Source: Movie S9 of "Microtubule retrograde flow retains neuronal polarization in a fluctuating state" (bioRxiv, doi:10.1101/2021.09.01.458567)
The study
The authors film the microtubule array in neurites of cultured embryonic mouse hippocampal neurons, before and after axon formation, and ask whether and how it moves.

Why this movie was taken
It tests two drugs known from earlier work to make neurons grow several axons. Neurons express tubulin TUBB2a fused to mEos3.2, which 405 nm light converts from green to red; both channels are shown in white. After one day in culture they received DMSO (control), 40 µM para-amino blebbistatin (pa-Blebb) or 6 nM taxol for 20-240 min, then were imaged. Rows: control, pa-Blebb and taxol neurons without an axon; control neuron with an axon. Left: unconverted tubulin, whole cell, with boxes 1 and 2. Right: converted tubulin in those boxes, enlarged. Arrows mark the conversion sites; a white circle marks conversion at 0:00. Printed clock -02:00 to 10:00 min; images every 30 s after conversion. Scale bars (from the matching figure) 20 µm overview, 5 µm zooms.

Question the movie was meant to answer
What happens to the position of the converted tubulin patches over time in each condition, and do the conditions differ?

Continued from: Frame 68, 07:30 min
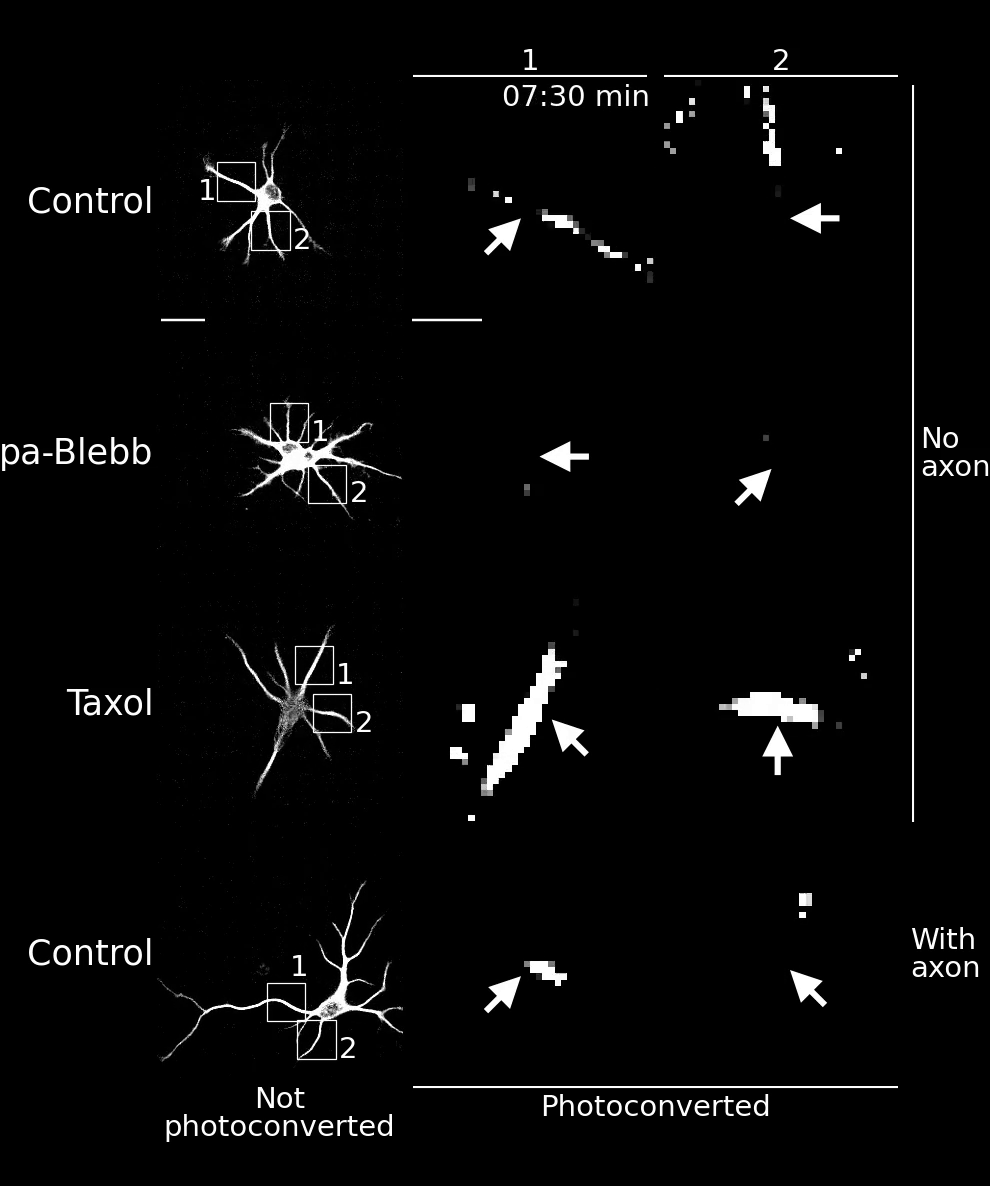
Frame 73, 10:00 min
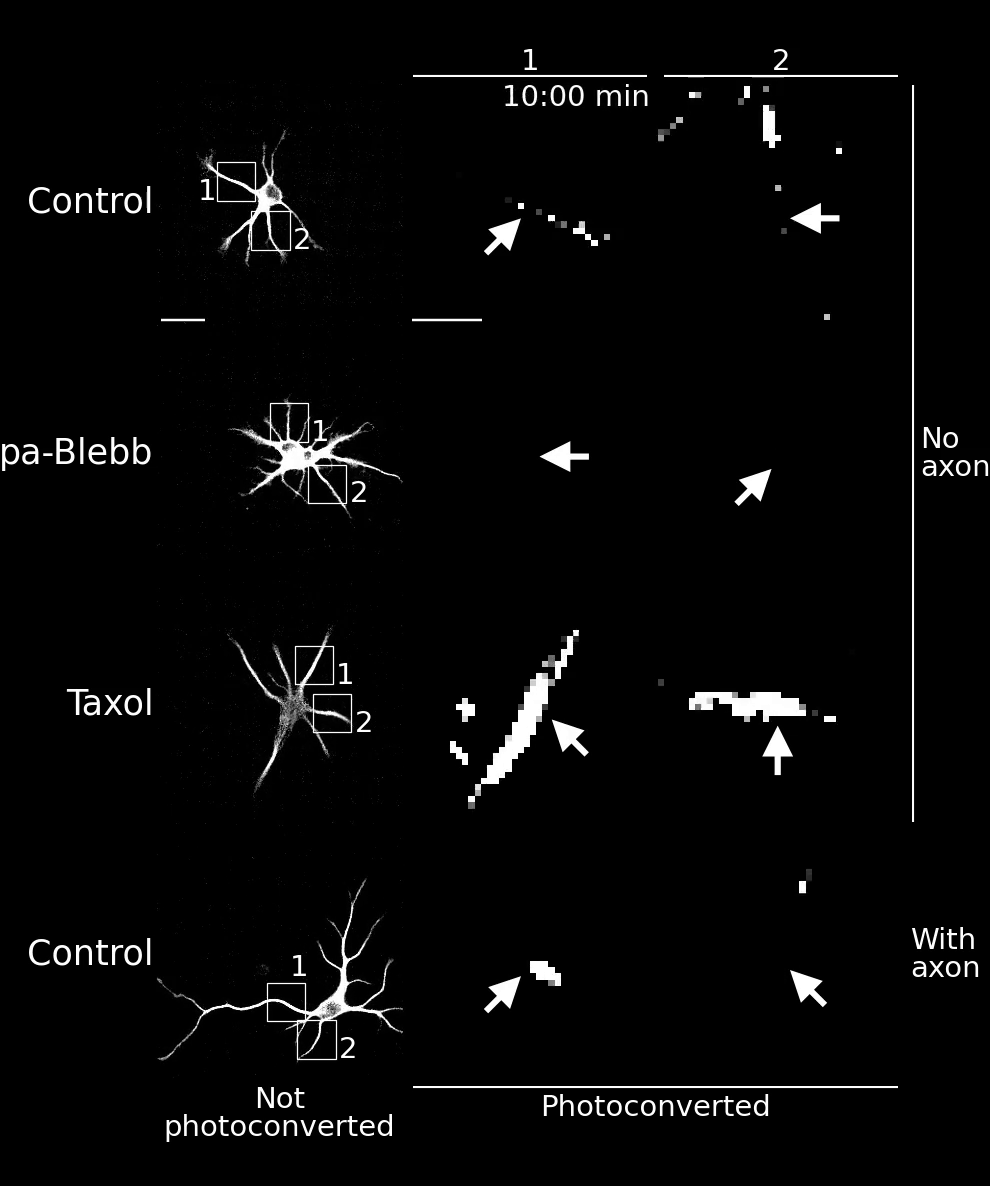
The polarised neuron carries the remnant of its minor-neurite array somaward almost steadily. Front and rear each advance about 1.6-1.8 µm in 2.5 minutes (0.6-0.7 µm/min), with only a brief stall of the front near 09:30, so transport dominates here even as turnover or bleaching shrinks the patch. The axon array holds its place in this interval, as if its polymer were held back or the forces on it balanced.

In unpolarised control neurite 2, the rear withdraws about 1.3 µm, mainly after 09:00, but the strand ahead also thins, so loss contributes. Neurite 1's core creeps somaward until it fragments at 10:00.

Taxol array 2 advances its soma-side end about 2 µm in small successive steps, while its core shifts less than 1 µm; sliding of a subset of microtubules probably explains this. Array 1 lengthens somaward mostly after 08:30, but its tipward strand is already there by 08:00 and then flickers, so tipward spread is not progressive here. The pa-Blebb arrays cannot be detected from 08:00 on.

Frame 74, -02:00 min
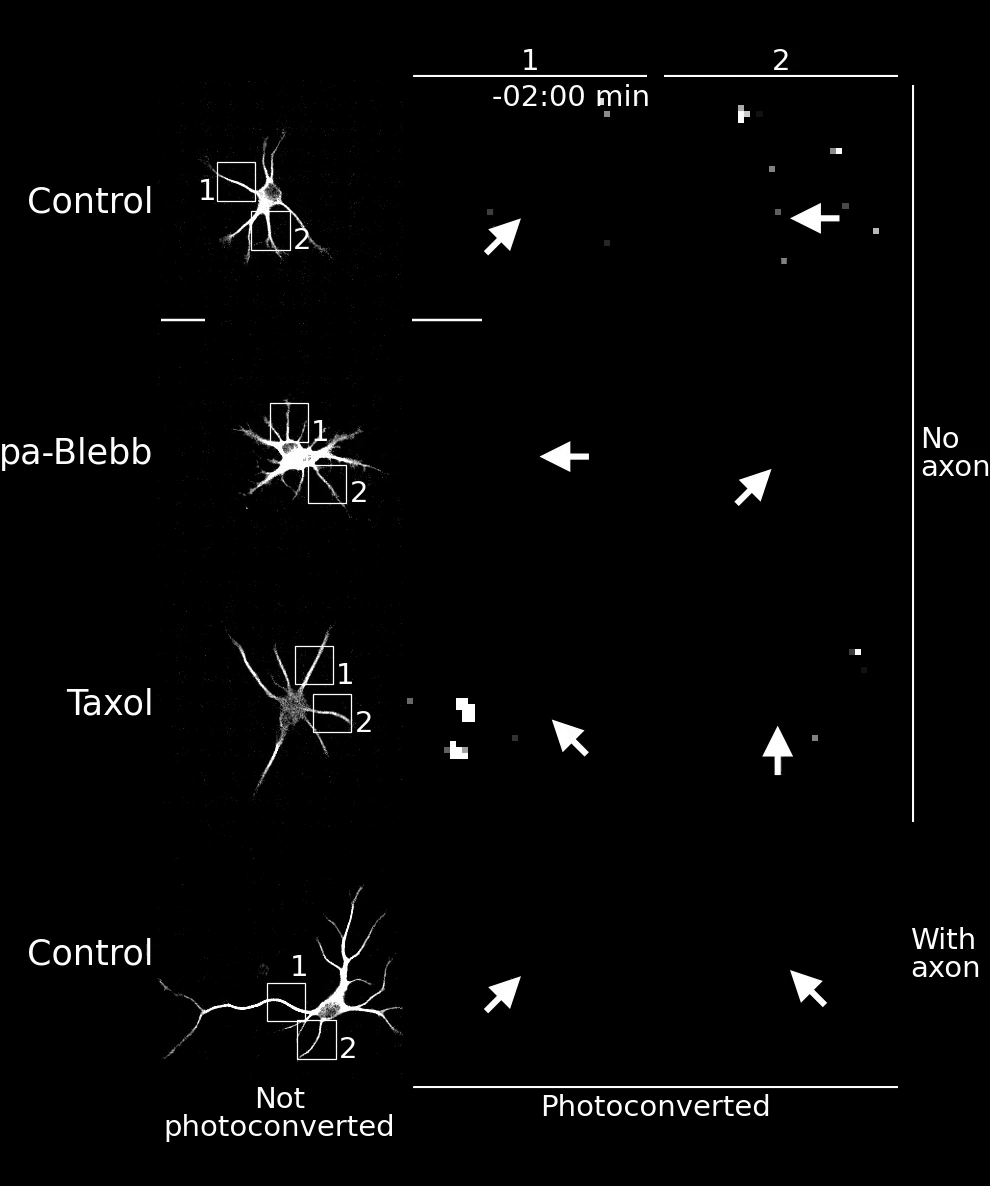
The neurons have done nothing new: the movie has looped back to before conversion. All eight sites are again empty, so the 10:00 patches, including the displaced minor-neurite remnant and the bulk of unpolarised control neurite 2, still have no counterpart at baseline.

Set against this start, the polarised cell's sampled minor neurite has much the same length at 10:00, although its marked array has moved about 6 µm somaward. Its tip did not stand still: it reached farthest near 04:00-05:00, by about 5 µm, and then withdrew. The array was already moving inward while the tip was extended, so microtubules must move within the neurite rather than only with a retracting tip. New polymer probably refills the stretch behind them and tubulin returns from the soma, but neither step is visible here.

The unsampled pa-Blebb neurite again ends roughly 7-10 µm longer. However, one branch of the untreated polarised neuron's axon also lengthens, by about 3 µm, so ordinary outgrowth could contribute. The taxol neuron's visible tips barely advance. With one cell per condition, none of this establishes a drug effect.

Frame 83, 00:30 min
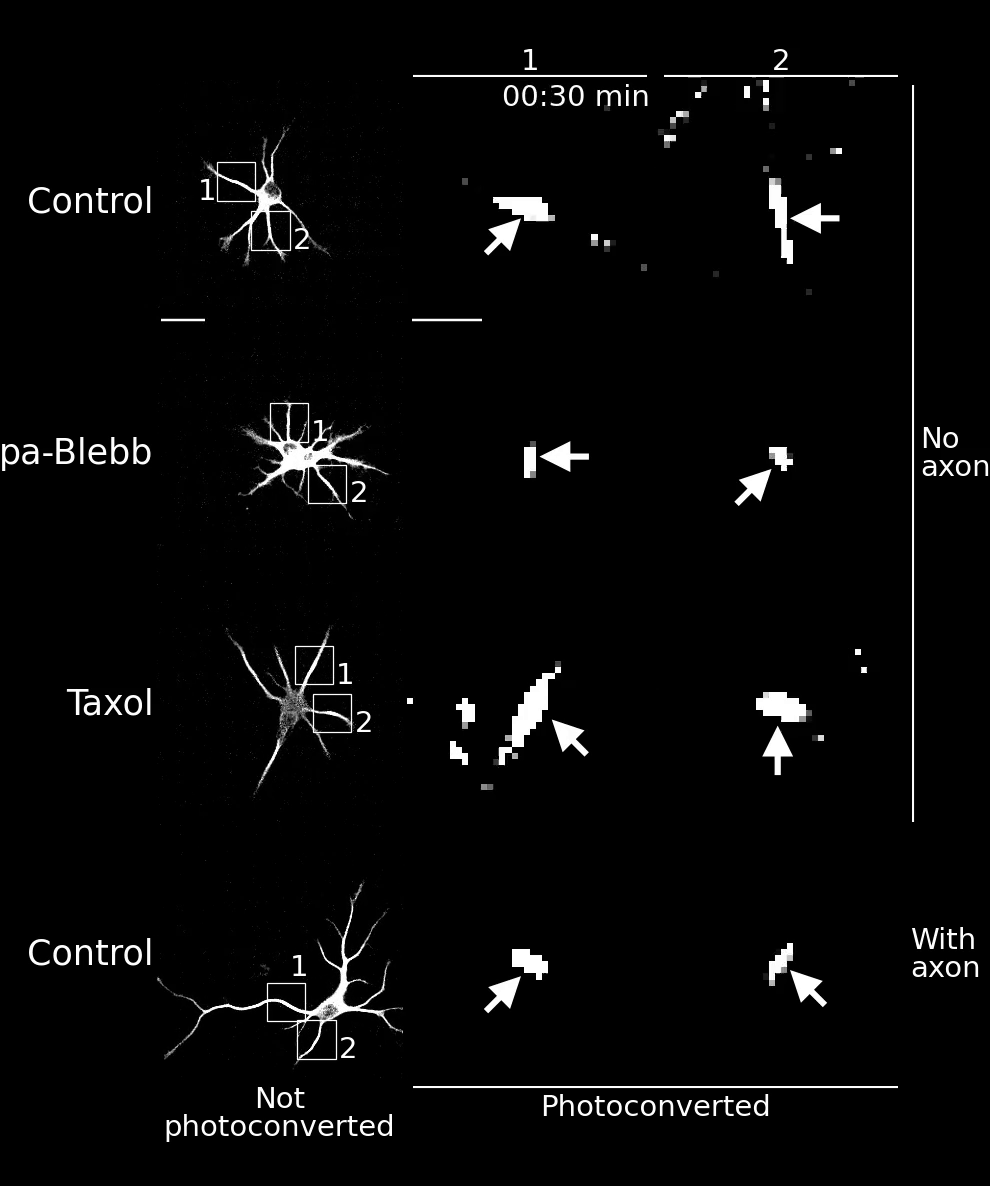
The neurons have done nothing new here: the third pass has reached the first image after conversion, and compact patches of mostly polymer-bound TUBB2a again mark all eight arrays.

The unpolarised control neuron also shows sparse converted-channel signal away from its patches, and more of it than before conversion. Near the somaward edge of box 2, some of it lies at the base of neurite 2, while a diagonal row matches a neighbouring neurite that was not targeted. A few pixels lie somaward along neurite 1. Soluble converted dimers could reach these places within 30 s by diffusion and may enter polymer there; stray 405 nm light or changing background are alternatives.

My earlier description of the signal near the soma as background was therefore incomplete, since some appears only after conversion. Faint tubulin ahead of neurites 1 and 2 is weak evidence for sliding, whereas displacement of a compact patch, as in the polarised cell's minor neurite, is stronger evidence.

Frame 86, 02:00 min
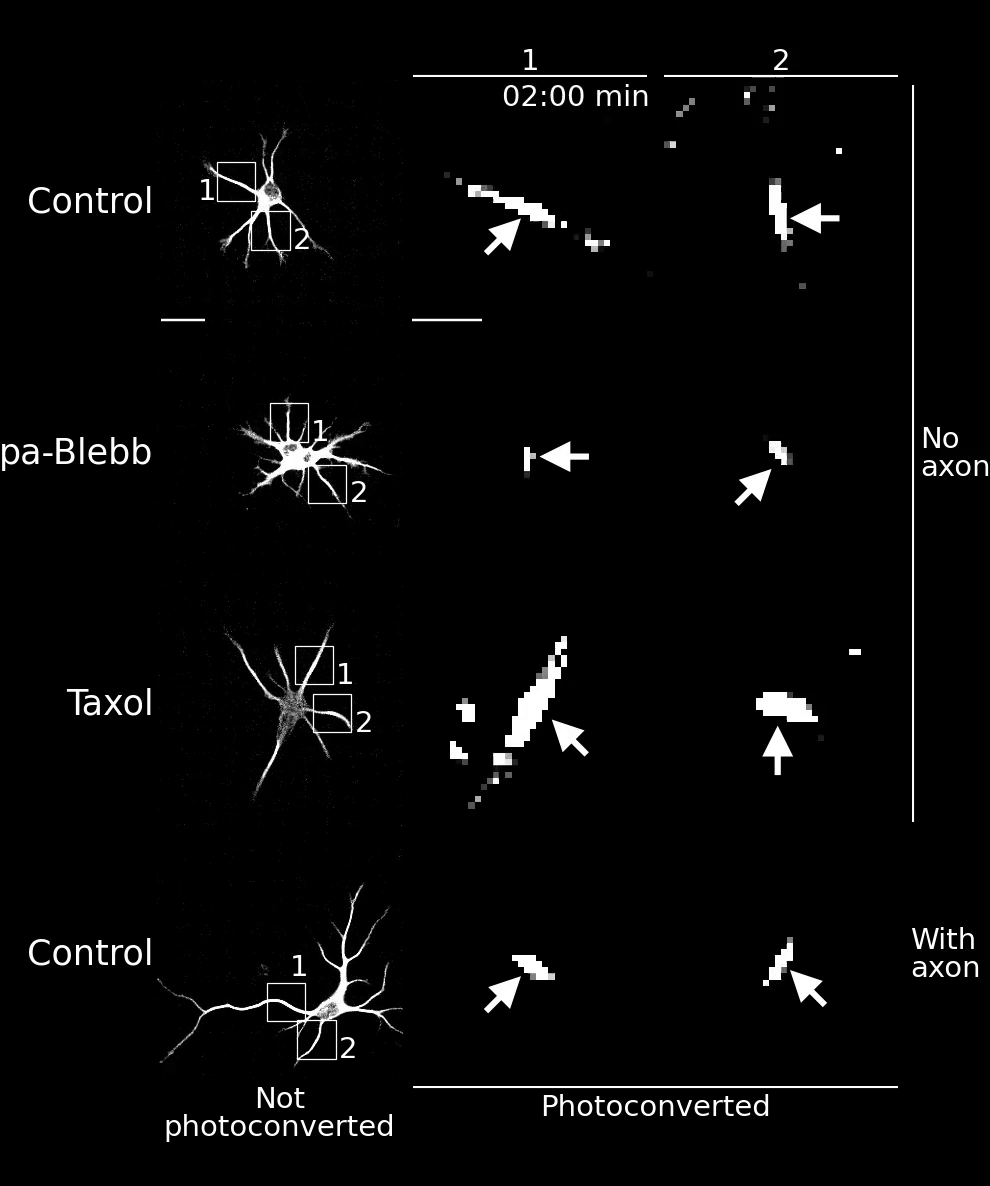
The neurons redistribute tubulin within some marked arrays before carrying any array as a unit, as in both earlier passes. In unpolarised control neurite 1, the patch thins as it lengthens, its tip-side end advancing about 2 µm, mostly after 01:00, while its soma-side end hardly moves. The thinning suggests that microtubules probably slide apart, although turnover with local reincorporation could look similar. Taxol array 1 instead keeps a broad core. Its tip-side end gains nearly 2 µm in two steps, while its somaward strand fills in at 01:00, then breaks up, so only the tipward extension is well supported here.

Neurite 2's tip-side end withdraws about 1 µm without an advance in front, which loss could explain. The axon, minor-neurite and pa-Blebb patches mostly thin, their ends shifting about a pixel.

The untargeted signal near the unpolarised control's soma dims unevenly by 02:00. That fits diluting soluble dimers, but it flickers too much to exclude background.

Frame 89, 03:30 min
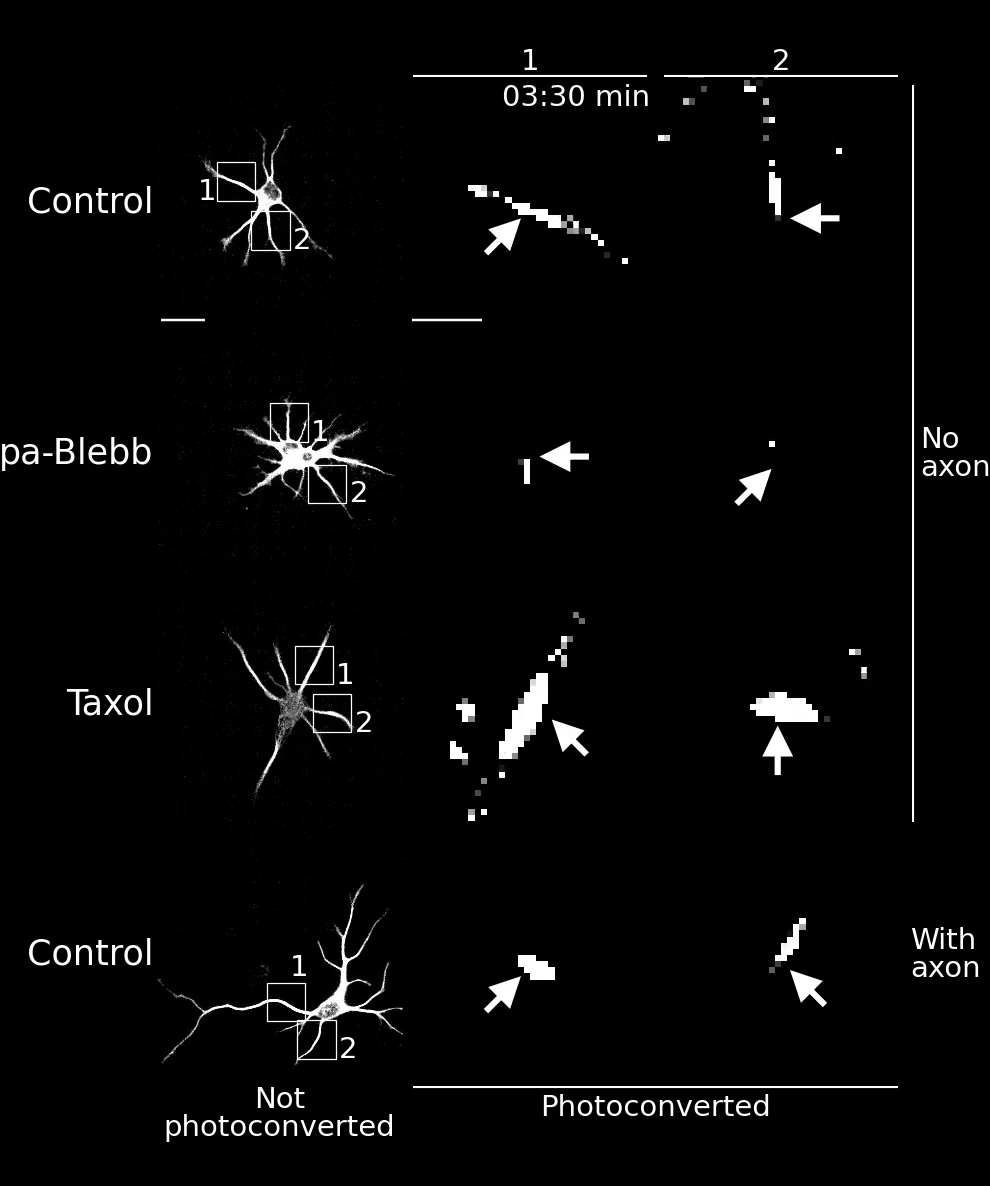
The polarised neuron starts carrying its minor-neurite array somaward between 02:30 and 03:30, with the biggest front step in the last 30 s. Front and rear each gain roughly 1-1.5 µm while the axon array's soma-side end stays fixed. The array probably moves when force on its crosslinked microtubules overcomes resistance, rather than gliding steadily.

In unpolarised control neurite 2, a thin front reaches about 1.3 µm somaward by 02:30, before the rear withdraws about 2 µm by 03:00. My second-pass note missed this early advance by starting at 02:30. Front-first movement favours sliding, although loss may shorten the rear. Neurite 1's core shifts at least 0.6 µm as its tipward end flickers.

Taxol core 1 also moves about 0.5 µm somaward, but its strands break up and flicker; array 2 barely changes. pa-Blebb array 1 shifts about 0.5 µm somaward by 02:30, then stops; the soma moves less than this, so cell drift is an unlikely cause. pa-Blebb array 2 splits at 03:00, its larger part reaching more than 1 µm somaward before almost all of it fades. Some microtubule movement therefore probably continues with myosin II inhibited.

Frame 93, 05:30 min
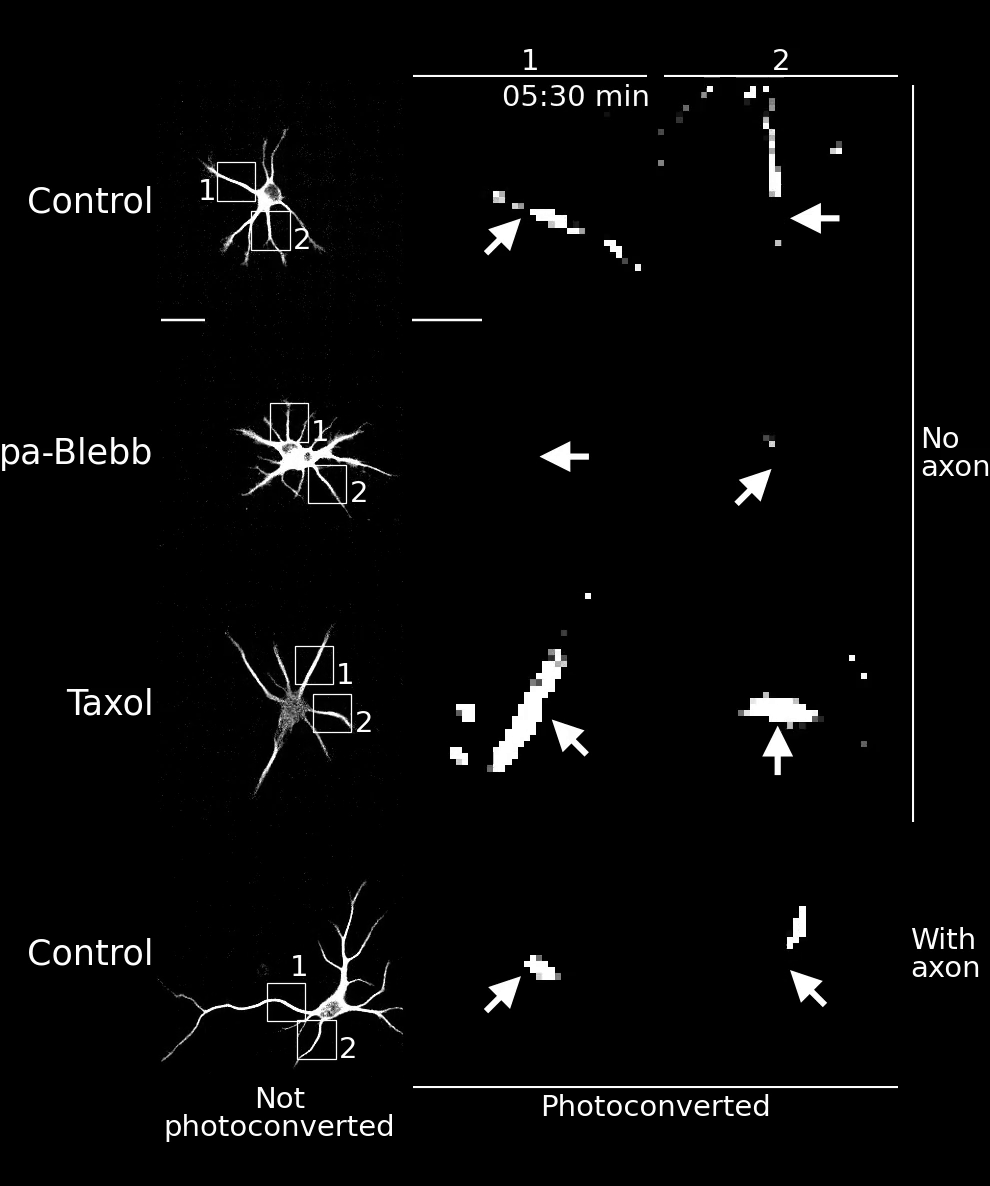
The polarised neuron keeps carrying its minor-neurite array somaward in uneven steps: it stays put until 04:00, then the front gains about 0.9 µm by 05:00 and holds. The rear withdraws about 1.5 µm, half of it in the last 30 s, so polymer loss or fading probably adds to transport. Both ends of the axon array also shift about 0.4 µm somaward by 05:00 and stay there. Very slow creep is therefore likely: the axon's array moves much less, rather than not at all.

In unpolarised control neurite 2, the thick part of the patch moves roughly 1 µm somaward, stronger evidence than the strand filling in ahead. Neurite 1's core mainly loses its tipward end while its front barely gains, so a full 1 µm shift is uncertain.

Taxol core 1 lengthens both ways within 30 s, then holds. So sudden a gain suggests already displaced tubulin crossing the display threshold. Array 2's core holds its place while its soma-side end extends nearly 1 µm at 05:30.

pa-Blebb array 1 fades below detection by 04:30, with one very faint point farther somaward at 05:00. The trace of array 2 keeps reappearing near one place about 1.3 µm somaward of its start, so this array looks stalled.

